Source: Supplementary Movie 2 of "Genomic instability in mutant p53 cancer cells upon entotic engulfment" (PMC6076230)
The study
The authors mix fluorescently labelled human cancer cells that differ in p53 status (mutant p53 or no p53) and follow by time-lapse microscopy how neighbouring cells interact and what becomes of them.

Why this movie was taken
It repeats, in a second cell line, observations first made in A431 cells. The cells are H1299, a human lung cancer line, in co-culture. Green cells carry eGFP and express the R273H p53 mutant; red cells carry mCherry and an empty vector (no mutant p53). Both colours only label the cell type; they do not report p53 level or any activity. Yellow means overlapping green and red signal. Single panel, live fluorescence imaging in a glass-bottom dish on a Nikon Biostation. The methods give one image every 10 min, with imaging begun 24–72 h after seeding; whether each movie frame is one such image is not stated. No clock or scale bar is visible in the frames supplied.

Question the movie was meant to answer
How do neighbouring green and red cells behave towards each other over time, and do their shapes and relative positions change?

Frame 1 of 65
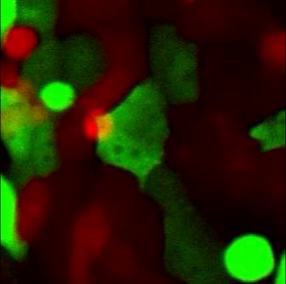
H1299 lung cancer cells lack p53 of their own, so this co-culture sets cells given the R273H mutant (eGFP) beside empty-vector cells that remain p53-null (mCherry). R273H disrupts p53's contact with DNA and, in other work, alters adhesion, migration and invasion. Such cells normally spread on the glass through integrin adhesions, crawl by actin remodelling, and round up when they divide, detach or die. The experiment asks whether p53 status changes how neighbours treat each other: whether they ignore, push, kill or engulf one another.

The culture is already crowded, with both cell types in contact. The central mutant p53 cell is well spread and angular. Two small round areas within it hold less eGFP; these are probably nucleoli in an eGFP-filled nucleus, since free GFP is less concentrated in nucleoli (shown in HeLa cells, PMC6053083) and other flat mutant cells here show similar spots, though vacuoles remain possible. At one edge the cell meets a compact, intensely mCherry-labelled body, far smaller than a spread cell but about as wide as the smaller rounded cells nearby, so it could be a whole rounded p53-null cell. Part of this body lies outside and part overlaps the mutant cell's eGFP, which fits early engulfment. In a widefield-like view, however, one lying above or below the other would look the same. Several eGFP and mCherry cells nearby are round and bright because their cytoplasm is thicker; mitosis, loosened adhesion or death could each explain this.

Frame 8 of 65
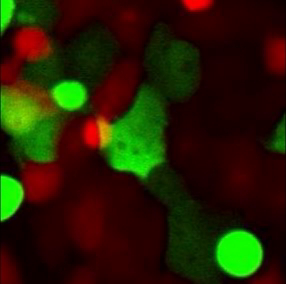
The central mutant p53 cell is contracting while it keeps its contact with the p53-null body. Its flank beside the body draws in and its eGFP brightens, probably in part because its cytoplasm thickens, although the brightness rises more than the outline shrinks. A strip of eGFP still overlaps the body. That persistence suggests adhesion or a partial wrap rather than a chance touch. Engulfment has not advanced, however: the overlap widens and narrows from moment to moment and about two thirds of the body remains outside. The two probable nucleoli persist.

Just above, a p53-null cell shortens from a long, diffuse shape into a compact oval against the central cell. At the culture's left, a spread mutant p53 cell withdraws its tail and rounds up abruptly, and the p53-null cell beside it also becomes compact. Loss of adhesion or entry into mitosis could explain the rounding; without a chromatin marker, neither is established, nor is any effect of one neighbour on the other.

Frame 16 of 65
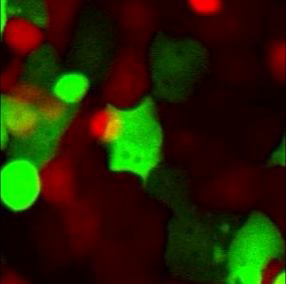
The round mutant p53 cell at lower right is alive and respreading, which weakens death as the reason it was round. It stays spherical, then a one-sided constriction makes it pear-shaped, and within the next frame it breaks into irregular lobes. Within a few frames two main lobes flatten into smooth-edged, dimmer cytoplasm as the eGFP spreads thinner. Mitotic exit with daughters reattaching is the likely explanation, because the constriction could be a cleavage furrow; but part of the cell lies out of view, so blebbing followed by re-adhesion remains possible. Small eGFP pieces stay behind beside a dim mutant neighbour, either shed cytoplasm or processes still attached out of focus.

The central mutant p53 cell keeps hold of the p53-null body, and a pointed corner now extends above it. The overlap is somewhat wider, yet nearly two thirds of the body is still outside, so engulfment is not established. This cell also shortens and briefly bulges along its far edge, suggesting cortical contraction. Its upper border becomes concave where the p53-null cell above fits against it; pushing and retraction cannot be distinguished.

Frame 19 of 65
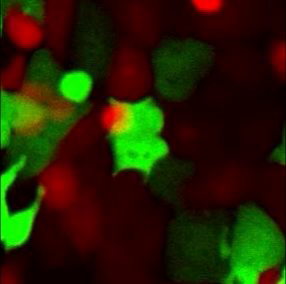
The p53-null body now moves into the central mutant p53 cell's territory: it shifts inward by nearly half its own diameter in three frames, and eGFP overlaps just over half of it instead of just over a third. That favours progressing engulfment, driven by the mutant cell's pull or by the body's own movement, but part remains outside, and a body sliding over or under the cell would look the same. The mutant cell is meanwhile under strong cortical tension: its far flank pinches into two lobes, and its lower edge arches between sharp corners, probably fixed adhesion sites.

The rounded mutant p53 cell at the culture's left is alive and reshaping, so death is now a less likely reason for its rounding. It stays smooth and round at first, then a deep wedge opens within one frame. By the next frame it has thrown a thin arm over its dim mutant neighbour and stretched away from the p53-null cell, which a narrow tip still touches. Like the lower-right cell, it is probably leaving mitosis, and the wedge could separate two daughters. The cell is cut off by the field edge, however, so renewed adhesion without division remains possible.

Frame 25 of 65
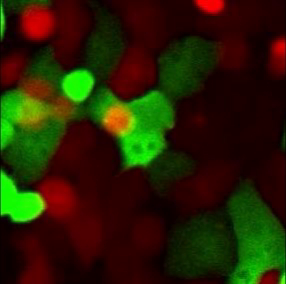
The central mutant p53 cell now overlaps most of the p53-null body, the strongest sign of engulfment so far. The body first slips a further quarter of its diameter inward, so that eGFP overlaps most of it, then drifts back almost as far. As it does, the cell's upper corner grows past it as a dimmer, thin lamella toward the round mutant neighbour, probably by actin-driven spreading, until eGFP lies on both sides and borders about 70% of the body's edge. One face, pointing away from the cell, still borders no eGFP. The lamella could also have crawled over or under the body, so internalisation needs depth information. The upper cytoplasm dims as it spreads, while the lower part stays thick and keeps its two probable nucleoli.

At the left, the mutant cell withdraws its arm and shortens the tip touching the p53-null cell, drawing its own body into broad contact. That suggests contraction against an adhesive anchor. It remains compact and bright, so my reading of post-mitotic respreading is weakened.

The lower-right mutant cell elongates. The eGFP pieces beside it merge with its edge and disappear, so they may have been retractable processes rather than shed cytoplasm.

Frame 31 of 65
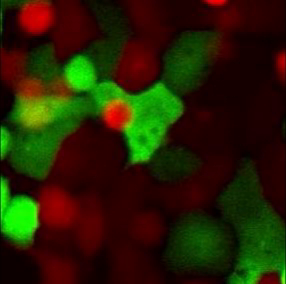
The central mutant p53 cell is cupping the p53-null body rather than finishing its uptake. The overlap over the body drops sharply within one frame and stays low, leaving nearly pure mCherry in a notch of brighter eGFP. The cell has not let go, however: eGFP still borders roughly 70% of the body's edge throughout, so the body is probably displacing eGFP inside a deepening pocket, though it may instead have slipped out from over or under the cytoplasm. Its face away from the cell borders no eGFP. The arm beyond the body brightens and broadens, probably as cytoplasm flows in, while the far upper corner advances.

At the left, the bright mutant mass resolves into two bodies with a dark gap between them, reviving the two-daughter reading, though two unrelated neighbours would look the same. The nearer one keeps a flattened contact with the still-compact p53-null cell. The round mutant cell above the central one dims without clearly widening, so respreading is not yet shown.

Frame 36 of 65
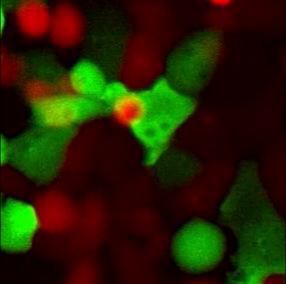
The central mutant p53 cell is drawing cytoplasm around the p53-null body again and carrying it along. An eGFP-overlapping rim thickens around the body's near and upper sides over the last few frames, leaving an mCherry-rich core, while the outer face stays uncovered. Cell and body shift together toward the advancing far corner, so adhesion or a deep cup is likelier than a passing overlap. Closure is not shown, and a thin sheet over or under the body remains possible. The arm beyond the body meets the round mutant neighbour as that cell elongates toward it, then beads into a knob, probably by cortical contraction.

At lower right, a broad, dim mutant cell rounds quickly into a brighter sphere and pulls clear of its neighbour, while a flat p53-null cell at upper left also compacts. Mitotic entry would explain both, but detachment would too.

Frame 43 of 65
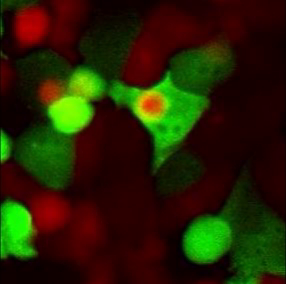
The central mutant p53 cell now appears to have taken up the p53-null body. Its cytoplasm closes step by step over the last exposed face, and by frame 42 an unbroken eGFP-overlapping rim surrounds an mCherry-rich core, as expected if the body displaces cytoplasm within a vacuole. The body moves in from the open notch but still lies close to the margin, at the neck between arm and cell body: the rim is thin on two opposite faces, one against the p53-null cell above. This is stronger than the earlier partial cup, though without depth a body pressed into the cell's upper or lower surface remains possible. The cell stays spread and keeps its two probable nucleoli beside the body, while its arm thins and becomes ragged, probably retracting.

To its left, a mutant cell whose eGFP overlaps mCherry withdraws its tail and rounds into a bright sphere. mCherry overlap also spreads across the round mutant cell above it as a neighbouring p53-null cell's extension is lost; uptake and overlap both fit.

The compacted p53-null cell at upper left abruptly becomes two bodies that dim and flatten, supporting mitosis. The lower-right sphere remains round, now touching its neighbour.

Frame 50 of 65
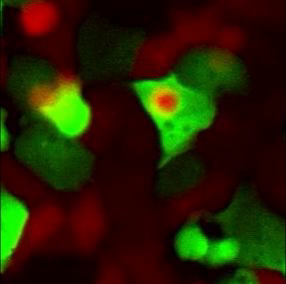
The central mutant p53 cell now carries the p53-null body as cargo, which strengthens the case for uptake. Its arm, once in contact with the round mutant neighbour, thins, dims and is gone by the end, confirming the retraction I suspected. As the cell shifts away from that neighbour, the body moves with it, keeping its size and mCherry-rich core, and its eGFP-overlapping rim thickens into a broader collar on nearly every side. A loosely overlying body would probably lag, but one stuck to the cell surface could travel too. The core shows no clear loss of mCherry, so digestion is not evident; mCherry resists acid and can outlast early breakdown (PMC3931630).

The lower-right mutant sphere stays round, elongates slightly, then becomes two joined bodies within one frame. That strongly supports mitosis and cytokinesis, and argues against simple detachment.

At left, the bright mutant cell becomes angular and pushes out between the mCherry-rich body and its round mutant neighbour. That neighbour shrinks from view as the bright cell expands over its place, and by the end the two have no separate outlines in projection. mCherry and eGFP overlap there, but stacked cells would look the same as engulfment.

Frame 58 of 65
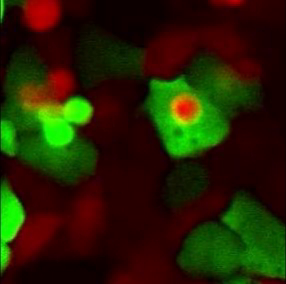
The mutant p53 daughters at lower right complete their return to interphase-like shape, which strengthens the mitosis reading. They change shape irregularly, probably through cortical blebbing, and become two smooth, abutting bodies. One flattens and dims first; by the end neither bright sphere remains, and one broad daughter presses against mutant cytoplasm where the other has probably spread over or beside its neighbour.

At left, the bright mutant cell smooths into an oval, bulges, and resolves into two similar round bodies. Cytokinesis is possible, but the round mutant neighbour merged with this cell in projection shortly before, so two overlapping cells sliding apart would explain it equally well. A compact mCherry body comes into view beside them before they separate and stays outside both, so its earlier overlap there was at least partly stacking.

The central mutant cell withdraws its lower tail, probably by releasing adhesions, and broadens slightly into a polygon. The p53-null body travels the same way, but farther than the two probable nucleoli, so it is not rigidly fixed to the nucleus. It keeps its full eGFP-overlapping rim through this reshaping. That further supports internalisation without settling depth; the core shows no visible breakdown.

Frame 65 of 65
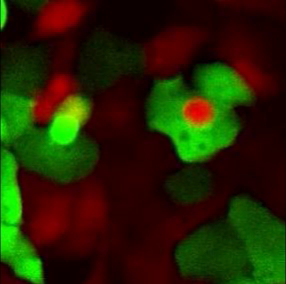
The central mutant p53 cell still carries the p53-null body, but its eGFP-overlapping rim has thinned on one side. As the cell respreads into an irregular, notched outline, its cytoplasm dims mainly between the body and the mutant neighbour above, to about half its earlier brightness, while the opposite side stays bright. The body shifts sideways toward that neighbour, farther than the two probable nucleoli do, so it moves partly on its own. That fits an engulfed body sliding within the cell toward its edge, but also one pressed into its surface. Its mCherry core persists, so neither digestion nor death is shown.

That neighbour contracts and brightens late, opening a cleft against the central cell. Its mCherry overlap slides to its far edge and fades, favouring stacking over uptake there.

At left, the two mutant bodies press together again, and one abruptly dims and overlaps mCherry. It now resembles the round mutant cell that occupied this place earlier, which makes two separate cells at least as likely as daughters; uptake or eGFP leakage from a dying cell remain possible. A round p53-null cell at upper left elongates, so it is alive and probably respreading.

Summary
H1299 cells adhere, crawl, divide and press on neighbours through actin-driven protrusion and cortical contraction; here R273H p53 cells and p53-null cells share a crowded layer. If each frame is one 10-min image, the movie spans about 10.7 h.

The central mutant cell already contacts a compact p53-null body at frame 1. The cell contracts strongly by frame 19 (3 h), and between frames 16 and 21 the body moves inward by about two thirds of its diameter. The cell extends an arm past it by frame 25 (4 h) and holds it in a notch at frame 31 (5 h). Between frames 36 and 42 (about 5.8–6.8 h) its cytoplasm closes around the body in projection. It then retracts the arm and carries the body as it moves and reshapes until frame 65. This is probably engulfment, as the authors' movie legend also states, although these frames do not resolve depth.

Elsewhere, mutant and p53-null cells round and respread. Likely divisions appear in a p53-null cell by frame 38 (6.2 h) and a mutant cell by frame 50 (8.2 h), so rounding alone did not mean death.

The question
Partly answered. Neighbours change shape and position continually, and one mutant p53 cell progresses from touching a p53-null body (frames 1–16) to drawing it in and cupping it (16–36) and apparently enclosing it (42–65). The complete eGFP-overlapping rim at frame 50 and the shared movement afterwards are the best evidence. Other overlaps are ambiguous, and some faded or separated as stacked cells would. I saw no convincing uptake of a mutant cell by a p53-null cell, but one event in one small field cannot establish direction or dependence on mutant p53. The body is about as wide as the smaller rounded cells nearby, so a whole rounded cell is likelier than a small fragment; whether it was alive or died is not shown.

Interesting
First, uptake looks stalled, then resumes. eGFP borders about 70% of the body's edge from frame 25 to 36, then closes by frame 42. The sharp fall in overlap from frame 26 therefore need not be a retreat; the body may be displacing eGFP in a deepening pocket. Either partner could supply the force. In entosis the inner cell invades, but in A431 co-cultures mutant p53 hosts move toward their targets and seem to extend protrusions (PMC12218370), and the arm at frame 25 fits that. Confidence is moderate, because sliding in depth could mimic this. Confocal stacks with membrane and actin markers, with ROCK or Arp2/3 inhibition of each partner, would test it.

Second, the body keeps its size and a strong mCherry core for about 3.7 h after apparent closure. That is little time for breakdown: in MCF7 entosis the first two stages, before the cell is visibly degraded, last about 1 and 7 h (PMC5624876), and vacuoles around live inner cells hold a fairly stable pH (PMC7822940). mCherry also resists acid. Persistence is clear, its meaning is not. A pH-sensitive reporter, LAMP1, LC3 and a caspase sensor would separate these.

Third, two eGFP-poor spots keep nearly the same spacing throughout, and other flat mutant cells show similar ones. They are probably nucleoli in an eGFP-filled nucleus, which would lie beside the body, as in cell-in-cell hosts whose nucleus is pushed aside. The body later moves farther than the spots, so it is not fixed to the nucleus. Confidence is moderate; live DNA dye and fibrillarin labelling would decide.

